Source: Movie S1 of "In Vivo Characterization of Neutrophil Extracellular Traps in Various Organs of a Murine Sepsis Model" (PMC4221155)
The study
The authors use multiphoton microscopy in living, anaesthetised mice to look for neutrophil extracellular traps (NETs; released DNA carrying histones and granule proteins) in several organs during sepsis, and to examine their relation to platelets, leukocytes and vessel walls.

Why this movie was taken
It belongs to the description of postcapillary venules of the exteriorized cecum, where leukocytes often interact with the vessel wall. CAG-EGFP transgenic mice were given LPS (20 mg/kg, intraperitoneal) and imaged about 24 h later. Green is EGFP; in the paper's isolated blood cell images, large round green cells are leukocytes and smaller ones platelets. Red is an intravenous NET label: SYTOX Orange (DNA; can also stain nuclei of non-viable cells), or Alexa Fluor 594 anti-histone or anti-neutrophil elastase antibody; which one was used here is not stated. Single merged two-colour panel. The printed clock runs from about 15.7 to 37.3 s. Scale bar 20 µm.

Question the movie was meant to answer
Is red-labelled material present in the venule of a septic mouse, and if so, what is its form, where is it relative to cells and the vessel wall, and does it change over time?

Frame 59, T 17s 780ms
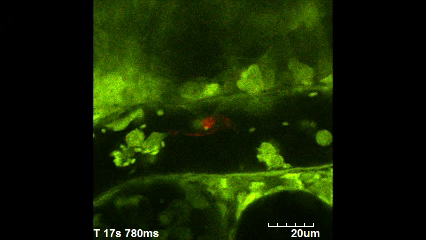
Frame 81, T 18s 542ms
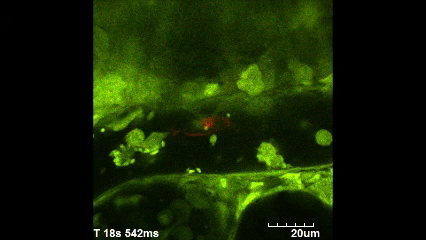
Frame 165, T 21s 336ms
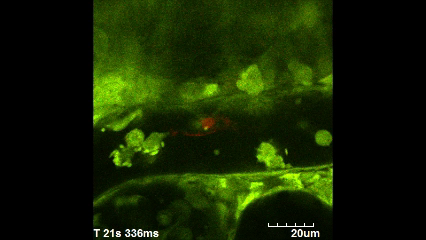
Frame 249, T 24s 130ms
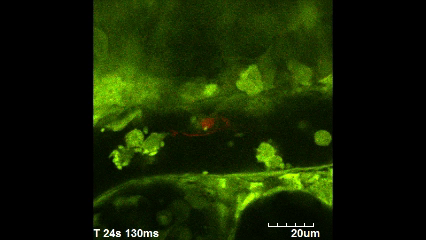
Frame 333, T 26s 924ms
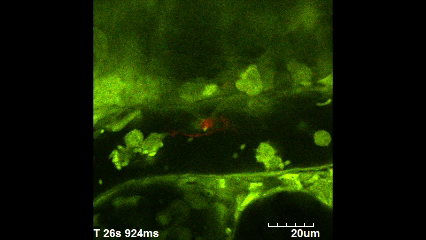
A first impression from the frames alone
The NET-labelled loop lies upstream of its body and does not fold over in the flow, implying a second anchor or tension. Seen: the veil or loop extends against the inferred flow direction and keeps its outline for about 19 s, while platelets pass at tens of µm/s. The thread keeps a gentle bow and shows no obvious flutter. Inference: material held only at the body should trail downstream, so the loop is probably attached upstream or out of plane. Body, loop and thread may form one tensioned cable whose thickest part is the body. The summary calls the material anchored but does not use this mechanical clue. A stiff remnant, or slow local flow at that depth, is an alternative.

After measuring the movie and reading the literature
A NET keeps a still loop facing the flow
In one septic mouse venule, a red-stained trap-like structure kept a small loop on its upstream side for 19 seconds while platelets streamed past, but whether a second attachment holds the loop there was not tested.

The claim needs three tests that are unavailable: a z-stack, a brief flow stop, and wall or VWF labels. What follows is one structure in one movie.

The first reader's observation holds. Platelets move right to left at tens of µm/s and up to about 120 µm/s. Around the structure, 44 leftward pairs were found where shuffling predicts 17, and only 7 rightward pairs. A small closed loop and spur therefore lie upstream of the body. The long bowed thread lies downstream and ends beside an adherent cell cluster, as a trailing streamer would.

Body, loop, thread and tissue share a drift of about 3 px. Beyond that, thread and loop residuals are 0.1-0.3 px, and injected vertical shifts of 1.5 px are recovered. Net loop-body change is about 0.1 px, or 0.05 µm. Flutter faster than 0.25 s is not tested.

Does this imply a second anchor? Movie S2 is the only usable comparison, and its thread points downstream, so the upstream arrangement repeats in 0 of 1. Its quick cross-stream jitter is about 0.1 µm, like S1, so low jitter does not prove tension. Against my preferred reading, its far part drifted about 0.6 µm while tissue barely moved, and its vertical and centroid scatter were larger. S1 is stiller over time, which is compatible with extra restraint. One comparison, with different flow and analysis, cannot settle it.

Other clues are mixed. As focus shifts in the first 2-3 s, the body dims while thread and loop brighten, and a faint haze appears upstream. A dim green strand leads from body to the obliquely cut wall. These suggest continuation out of plane. But the haze is only 1-2 grey levels, is smaller against the background above it, and the early images are heavily compressed. Thread and loop later dim by 16-17% without the body, from unknown cause. The ring may simply be part of a compact remnant or a dead cell's rim, which needs no anchor of its own.

The authors show this view in Figure 1A-i as a reticular structure anchored to leukocytes, without direction or load. Wall-held NETs are known (PMC4389265), as are load-bearing neutrophil tethers and slings (PMC8230032). What is left is a measured arrangement in one example: loop upstream, thread downstream, steady for 19 s. I give a compact attached remnant about 57%, a separate upstream or out-of-plane anchor about 30%, and a single tensioned cable about 13%.

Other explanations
These overlap and are not exclusive.
1. Rim of a label-permeable dead cell (body = nucleus, ring = outline). For: closed ring, body roughly 7 µm, SYTOX Orange can stain dead nuclei, few platelet detections inside the outline (biased by static signal). Against: ring looks continuous with thread and spur. Part of the compact-remnant reading, about 30%.
2. Upstream or out-of-plane anchor: about 30%, evidence above.
3. Slow fluid at the loop's own depth: about 25% as a contributor. Against: local leftward pairs well above chance. For: one triple near 9 µm/s; z unresolved.
4. Flow reversed: under 5%; lag, triple and local tests agree.
5. Frozen or spliced frames: under 2%; platelets and noise change every image.
6. Single tensioned cable: about 13%.

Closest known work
Nearest opened: PMC4389265 (passages). Same: NETs held to vessel wall, in part by von Willebrand factor. Differs: liver sinusoids, infection; no flow-facing loop in passages read.
PMC4221155 (source, opened): same structure, reported as anchored and reticular, without mechanics.
PMC8230032 (opened at passages): neutrophil tethers behind and slings in front of rolling cells; same upstream load-bearing idea, but membrane, not NET label.
PMC9800590 (opened at passages): DNA elongates along flow; in solution.
PMC4928115, PMC6892814: abstracts only; load-bearing tethers, and shear-elongated DNA polymers.
Left as new: only that one anchored NET-labelled structure has a measured loop upstream and thread downstream, steady for 19 s.

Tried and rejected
My first draft said the trailing S2 thread was 'just as still'; withdrawn, since its far part drifted about 0.6 µm while tissue hardly moved. Stillness as proof of tension: rejected, low jitter also occurs in a trailing thread. S2 centroid scatter (0.64-0.92 px) has no matched S1 or noise control. Platelet tilt (-0.13±0.02) fits leftward flow but alignment could cause it. S1 lag-2 displacement: weak. Adherent clusters drifted a little more than the structure (x -3.5 and -3.8 px against -2.9 to -3.2), so anchors in the field are not perfectly rigid. Platelet exclusion within the outline: biased, weak.

